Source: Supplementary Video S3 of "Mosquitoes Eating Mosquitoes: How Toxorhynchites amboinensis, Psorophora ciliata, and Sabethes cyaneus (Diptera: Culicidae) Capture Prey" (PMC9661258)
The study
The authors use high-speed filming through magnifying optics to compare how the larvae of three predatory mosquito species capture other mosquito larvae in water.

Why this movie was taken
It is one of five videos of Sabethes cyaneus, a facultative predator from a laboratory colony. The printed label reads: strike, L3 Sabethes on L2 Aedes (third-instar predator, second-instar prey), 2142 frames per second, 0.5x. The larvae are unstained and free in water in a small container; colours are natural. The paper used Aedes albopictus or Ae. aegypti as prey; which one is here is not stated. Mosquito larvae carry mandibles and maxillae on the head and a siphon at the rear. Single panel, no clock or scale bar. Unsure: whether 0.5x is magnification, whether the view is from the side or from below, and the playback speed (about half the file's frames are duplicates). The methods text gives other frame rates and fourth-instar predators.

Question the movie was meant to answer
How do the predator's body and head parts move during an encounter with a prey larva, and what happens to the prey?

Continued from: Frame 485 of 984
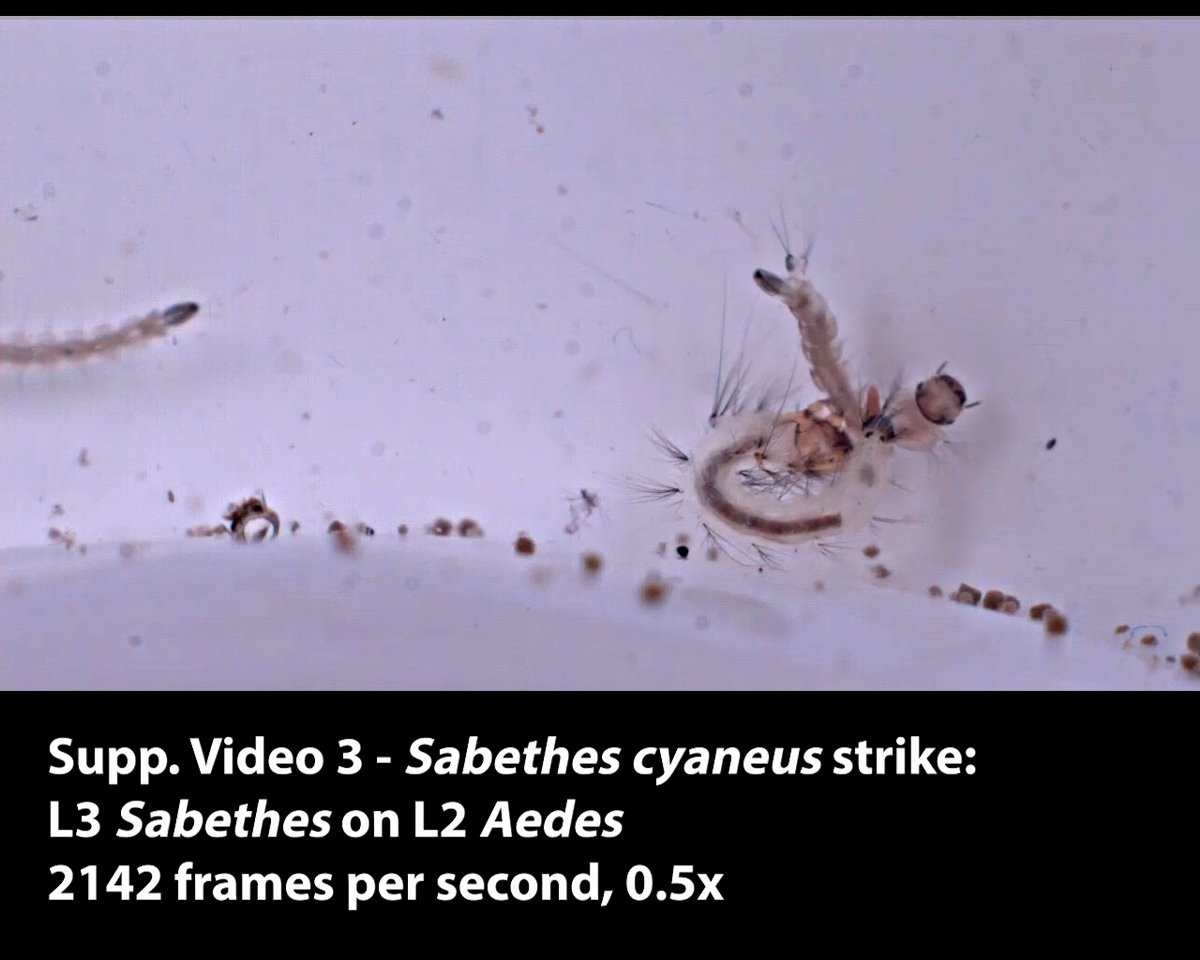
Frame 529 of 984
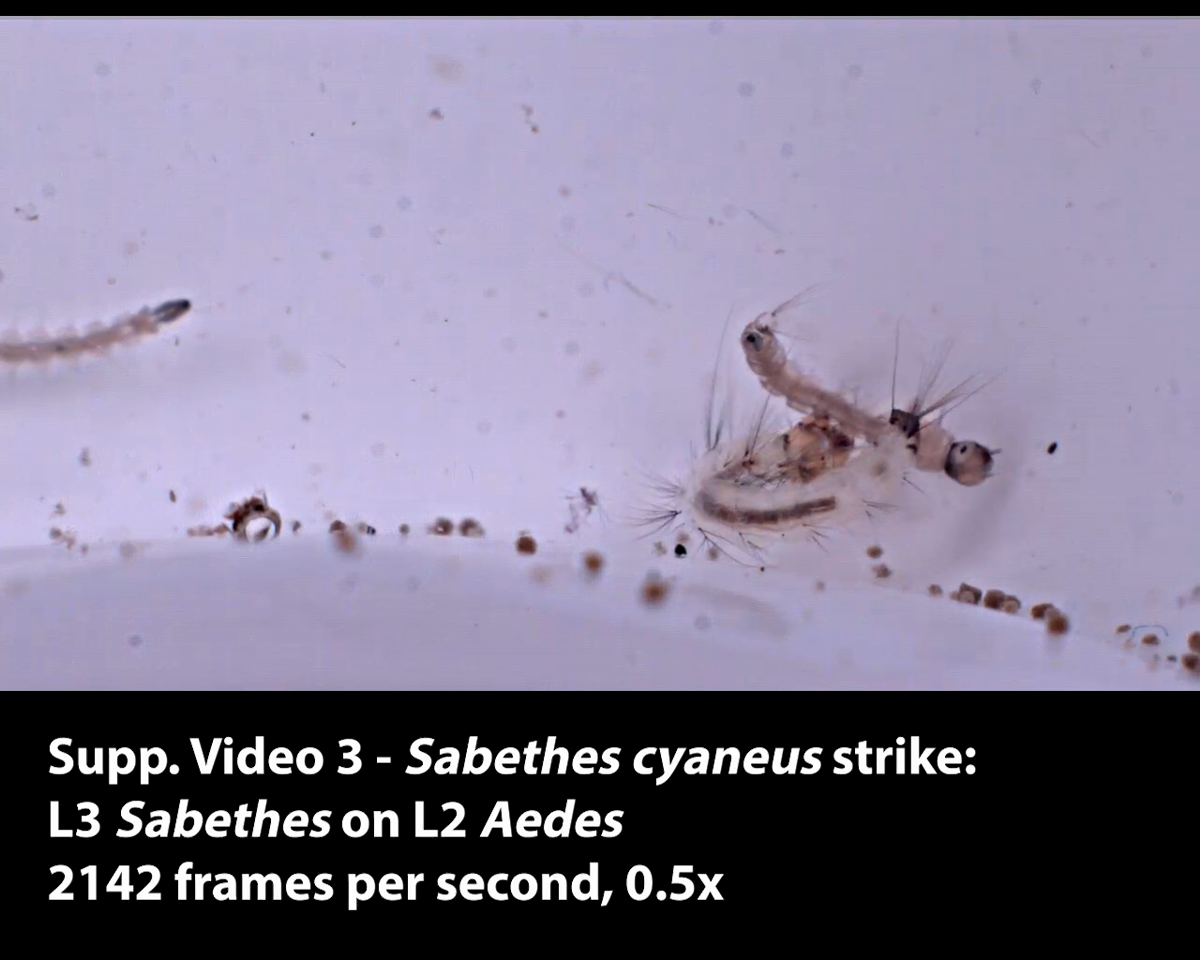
The predator keeps its grip through roughly ten more milliseconds while its ring and the prey twist together. The prey's trunk comes to lie across its mouthparts nearer mid-abdomen than at capture, so the prey may be sliding through the grip, although overlap in depth could give the same view. The predator's midgut changes from a rounded C to a flatter, shallower curve. Rolling of the folded body in depth probably explains this better than release, though slight uncurling is possible.

The Aedes first tips its rear end toward the viewer, bringing its siphon end-on, so tilt in depth explains much of its apparent shortening. Its last segments then hook over. Later, and faster, its head and thorax swing back away from its own tail, opening the V, and an eyespot rolls into view. Enough time has passed for a reflex, so it may be struggling. But the predator's anal saddle and fan of setae turn at the same time, and its siphon swings upright and then out of sight, so the tail could be levering the prey's front end instead. Either way, the Aedes does not break free, and no wound or repeated jaw stroke is visible.

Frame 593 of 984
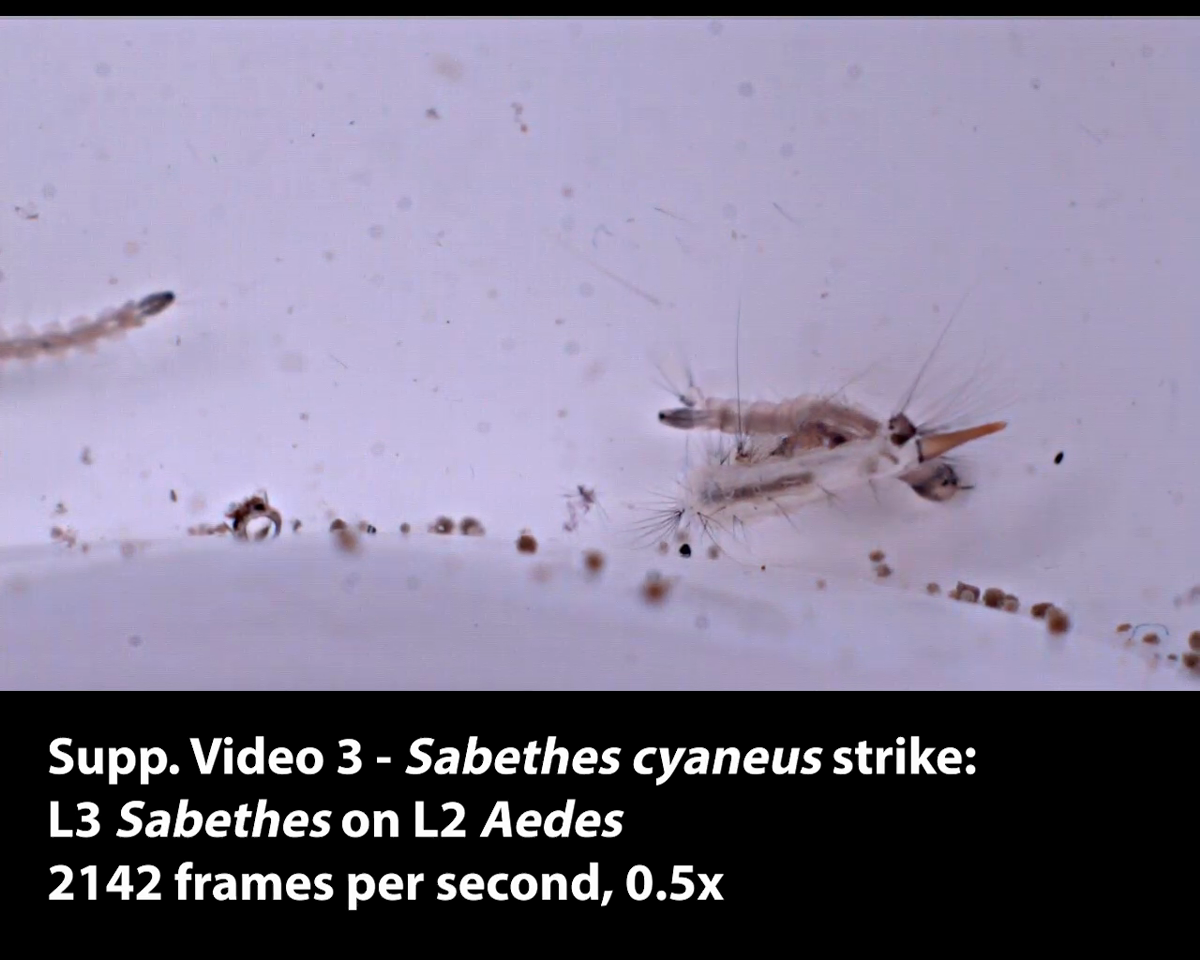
The predator has stopped using its siphon as a brace and appears to hold the Aedes mainly with its mouthparts. The siphon reappears quickly beyond the anal segment, pointing away from the jaws, then slowly levels. Meanwhile the midgut line straightens, so the rear abdomen is probably extending as inner-flank muscles relax, with some rolling in depth. The fold narrows from a ring to a hairpin, bent near the thorax, and the head stays against the prey's mid-abdomen.

The Aedes still does not get free. Its head drops behind the predator's tail, perhaps swept there as the tail turns. More slowly, its rear abdomen swings toward the predator's thorax, turning the siphon lengthwise and arching the trunk over the predator's head. The prey's tail and the predator's siphon rotate in opposite directions, so rolling of the pair as one unit cannot explain this. After probably about fifteen more milliseconds, an active struggle is plausible, but so is reorientation by the predator's head. No wound or jaw stroke is visible.

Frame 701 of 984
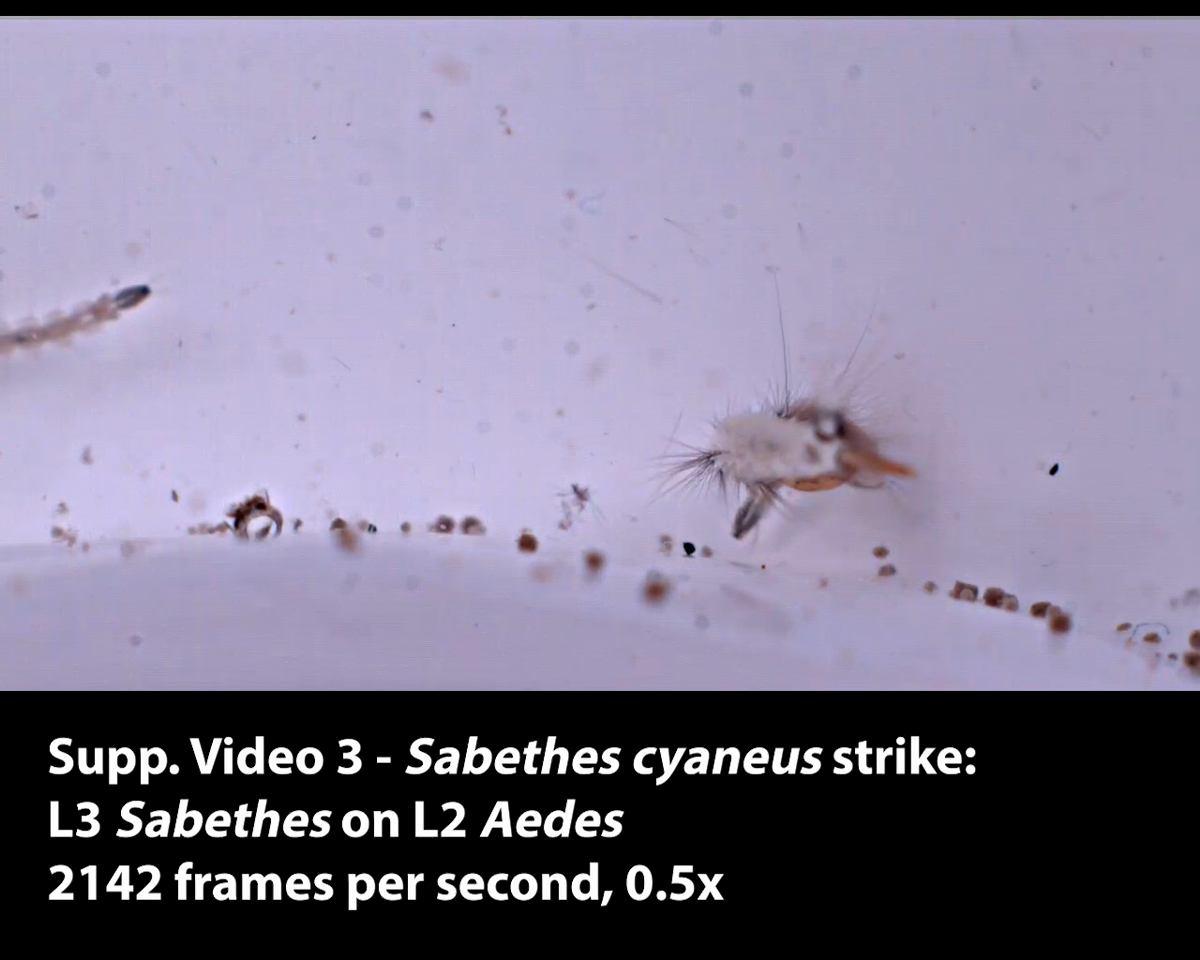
The predator keeps hold of the Aedes while turning its folded body in depth, and the prey's tail sweeps from one side of it to the other. The predator's trunk foreshortens strongly, its midgut line shortens and fades, and its anal segment turns nearly end-on, so the hairpin is pitching rather than opening. Its long setae stay on the same side, which argues against a simple roll about the long axis. This also suggests that depth rotation contributed more to the earlier midgut straightening than uncurling did.

The prey's siphon slips behind the predator's thorax, re-emerges on the opposite side, then slows. This swing is much larger than the predator's own turn and takes probably about 25 milliseconds, so a struggling body bend is plausible, though the jaws could be rotating the prey. Its head becomes largely hidden behind the predator's tail and siphon.

An amber edge emerging beneath the trunk is probably the predator's head capsule. The mouthparts are now hidden, so the grip is inferred from the pair staying together; feeding and wounding cannot be judged.

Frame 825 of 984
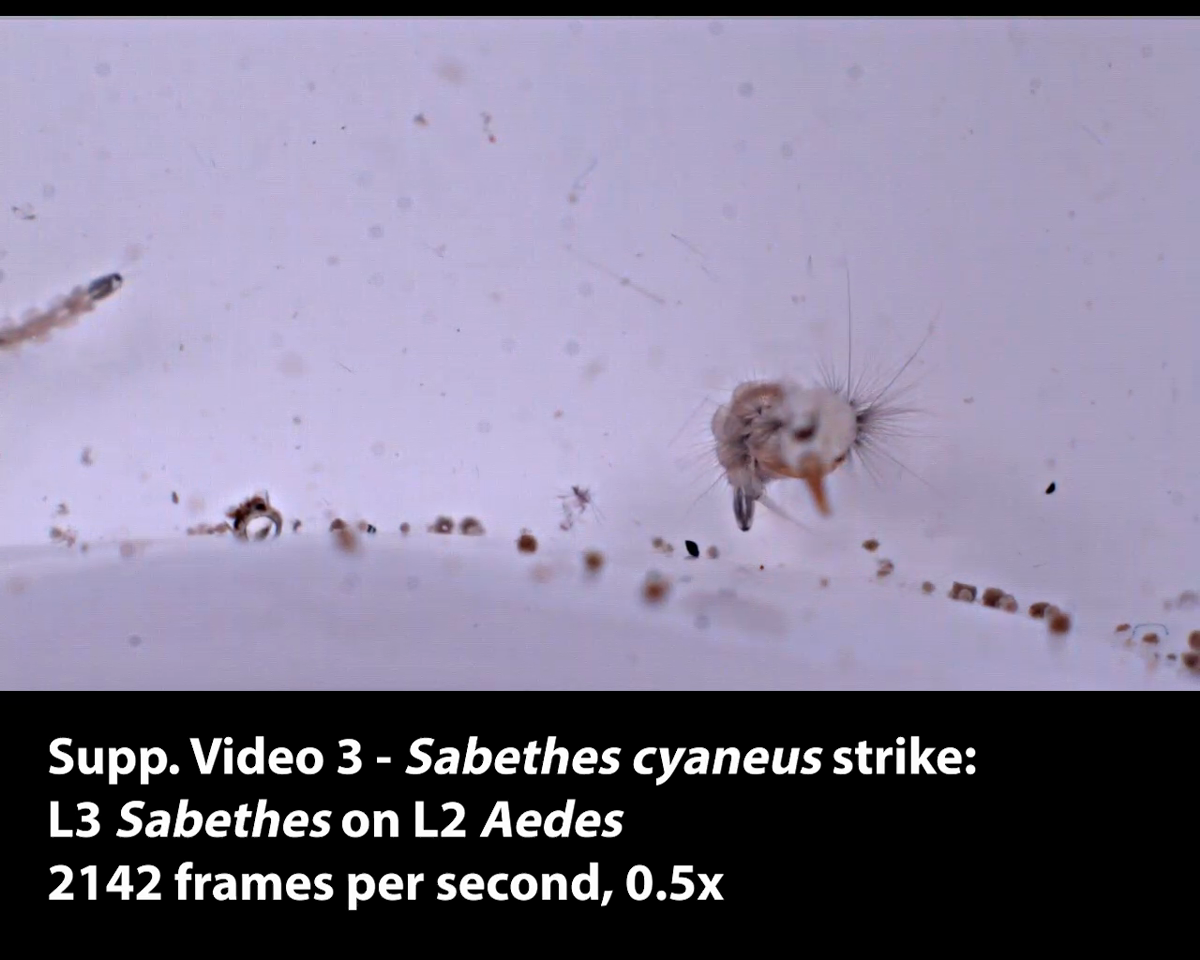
The predator keeps its Aedes while the folded pair turns in depth, probably largely as one unit. Its trunk shortens into an almost end-on view as its siphon swings from lying sideways to pointing down, fastest midway and then slowing. The prey's siphon swings the opposite way but also toward vertical. A shared turn that brings both tails toward or away from the viewer would produce this convergence without prey struggle; the shift of the predator's setae across its trunk fits too. Muscles may have started the turn, but the slowing suggests momentum damped by water.

The prey's segmented rear abdomen emerges beside the predator, leading to its siphon. It makes no clear escape bend over probably about 29 milliseconds, although a weak struggle could be hidden. The brown arc above it could belong to either larva. The jaws remain hidden, so grip is inferred and feeding cannot be judged.

The far Aedes continues the slow, nearly steady retreat it has shown throughout, without a visible bend, so it is probably gliding or drifting rather than reacting to the capture.

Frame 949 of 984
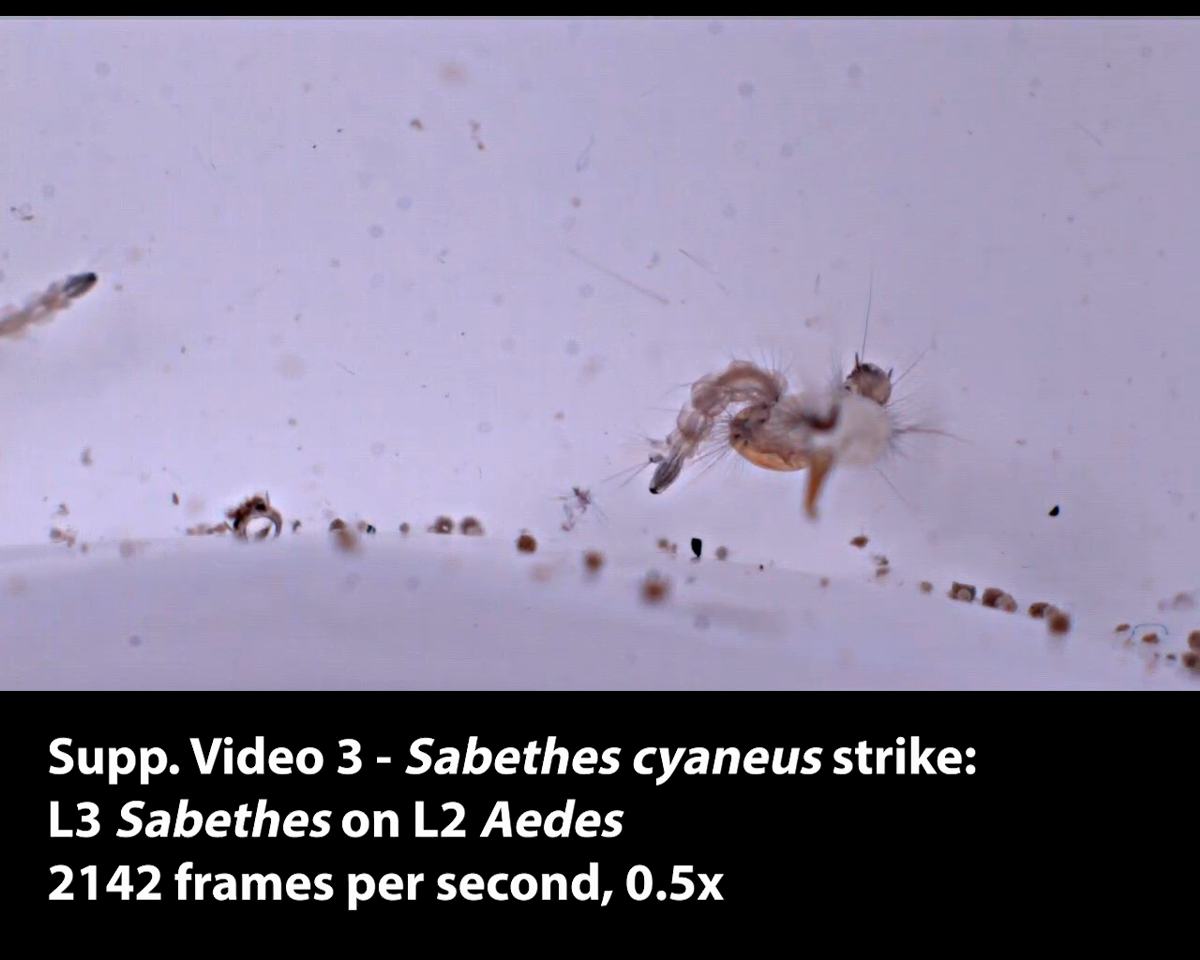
The captured Aedes is still alive enough, probably, to struggle: its front end sweeps behind the predator while its middle stays held. A brown body, most likely the prey's head, appears beneath the trunk, passes behind the predator's siphon, vanishes, then emerges on the opposite side with an eyespot and two points, probably antennae. The prey's tail meanwhile swings more slowly the other way. The predator's siphon turns the same way as the prey's tail, but only by about 15 degrees, and its trunk slides off its own head in this view, so the pair is still turning a little in depth. That turn may carry part of the tail's larger swing, but it does not account for the head going the opposite way. The prey's muscles are probably unbending its trunk, though jaw movements or elastic recoil could help.

The predator's head capsule turns into view against the arched prey abdomen, supporting a persistent mouthpart grip without the siphon as a brace. The brown arc noted earlier now looks like the prey's own abdomen. After probably another 29 milliseconds, neither escape nor a wound is visible, and chewing cannot be resolved.

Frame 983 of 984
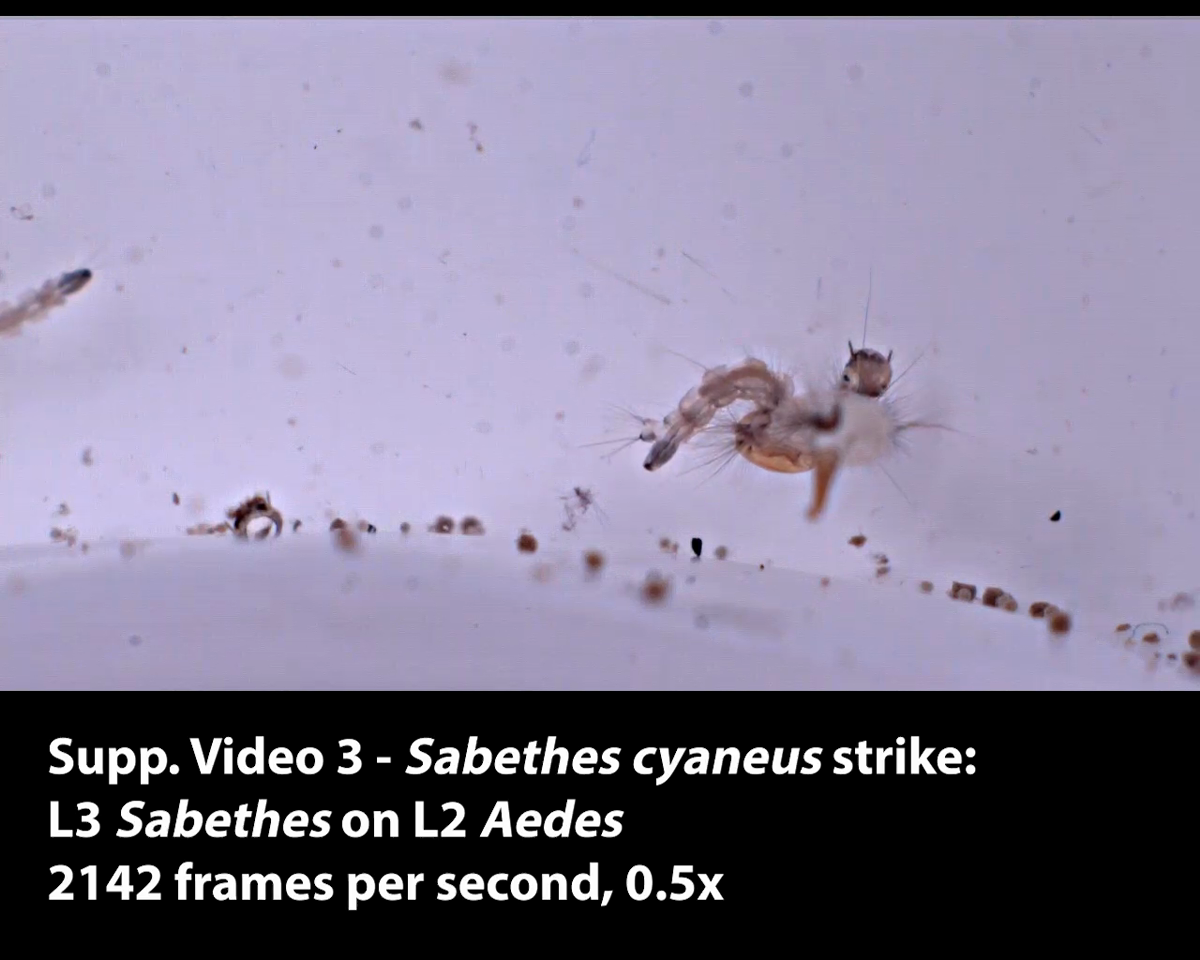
The predator ends the movie still holding the Aedes by its middle, while the prey's free ends keep opening slowly. The prey's head rises a little farther beyond the predator's tail and rolls toward face-on, showing two antennae and probably a second eyespot, which strengthens its identification. Its siphon lifts outward and its abdomen straightens slightly behind the arch. The predator's siphon and head capsule hardly turn over probably about eight milliseconds, so weak muscle action by the prey fits better than rotation of the pair, though elastic recoil or slow drift remains possible.

For the study's question, the predator's head and tail closed together in a fast body fold, and the siphon probably pressed the prey toward the mouthparts. The siphon then swung away, leaving the mouthparts as the likely sole grip. The prey's movements changed its posture without freeing it. Piercing, feeding and death are not visible, so this shows capture rather than its outcome.

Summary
A third-instar Sabethes larva captures a second-instar Aedes by folding its soft, fluid-filled trunk, probably through fast shortening of muscles on the prey-facing flank. If half the frames are duplicates, the movie spans roughly 230 ms. From frames 1 to 405 (about 95 ms), the Aedes makes two opposite swimming bends, each passing tailward, that carry it beside the predator. Meanwhile the predator slowly uncurls: its midgut bend falls from about 60 degrees to straight by frame 225, then reverses to nearly 30 degrees by 405. This opening, which slows with time, swings the siphon outward past the prey and turns the head. Its mouthpart tips then part (after about 389). The strike starts near frame 413, with both ends moving almost together and the gape widening; by 443 head and tail have closed on the front of the prey's abdomen, within about 7 ms. The siphon lies against the outer flank until shortly before frame 529, then swings away by 593. The prey stays held, apparently by the mouthparts, to frame 983. Its ends move, perhaps in struggle, but it does not escape. The far Aedes retreats slowly and steadily throughout.

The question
The movie answers this partly. Trunk movement is clear: slow uncurling (1–405), then a fast fold into a U (413–443), and the prey's kink and shift toward the jaws suggest that the siphon pressed it there (443–459). Head parts are partly answered. Paired hooked mouthparts part before the strike (389–405), spread wider as it starts (405–421), and one curves round the prey and flattens toward it (441–485), most likely closing. Mandibles and maxillae cannot be told apart, and piercing and chewing are not resolved. The prey's fate is also partial: it is caught near the front of its abdomen, later lies across the head nearer mid-abdomen, and is still held at frame 983. Wounding, feeding and death are not seen. Three sibling recordings (S1, S2, S4) show the same fold, with the siphon outside the prey and the prey then kept at the head, so the sequence is not unique to this encounter.

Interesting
1. The siphon, normally a breathing tube, seems to act as a sweep and brace opposite the jaws (437–529). Confidence is fairly high that it does this, because the siblings show it too, but contact force is unmeasured and depth overlap confuses contact here. Two synchronised views would test contact; shortening the siphon and comparing capture success with sham-treated larvae would test function.

2. The strike begins about 11–20 ms after the prey's siphon sweeps past the thoracic setae (325–365 to about 413), and mouthpart opening comes between. Touch or water flow on the setae may trigger it. Confidence is low: this is one event, and the trunk was already uncurling from the first frame. That uncurling could be a wind-up or simply recovery from an earlier bend; the sibling strikes start from a nearly straight trunk, so a strong opposite arch is not required. Delivering timed water jets or probe touches, with selected setae removed, would test the trigger.

3. The prey shows no clear escape bend while the fold closes (413–443), and strong movements of its ends come only afterwards. The strike may outrun its reflex. Confidence is moderate for the missing response and low for the cause, because the prey was also finishing a stroke. Measuring Aedes startle latency to a matched stimulus at different stroke phases would separate these.

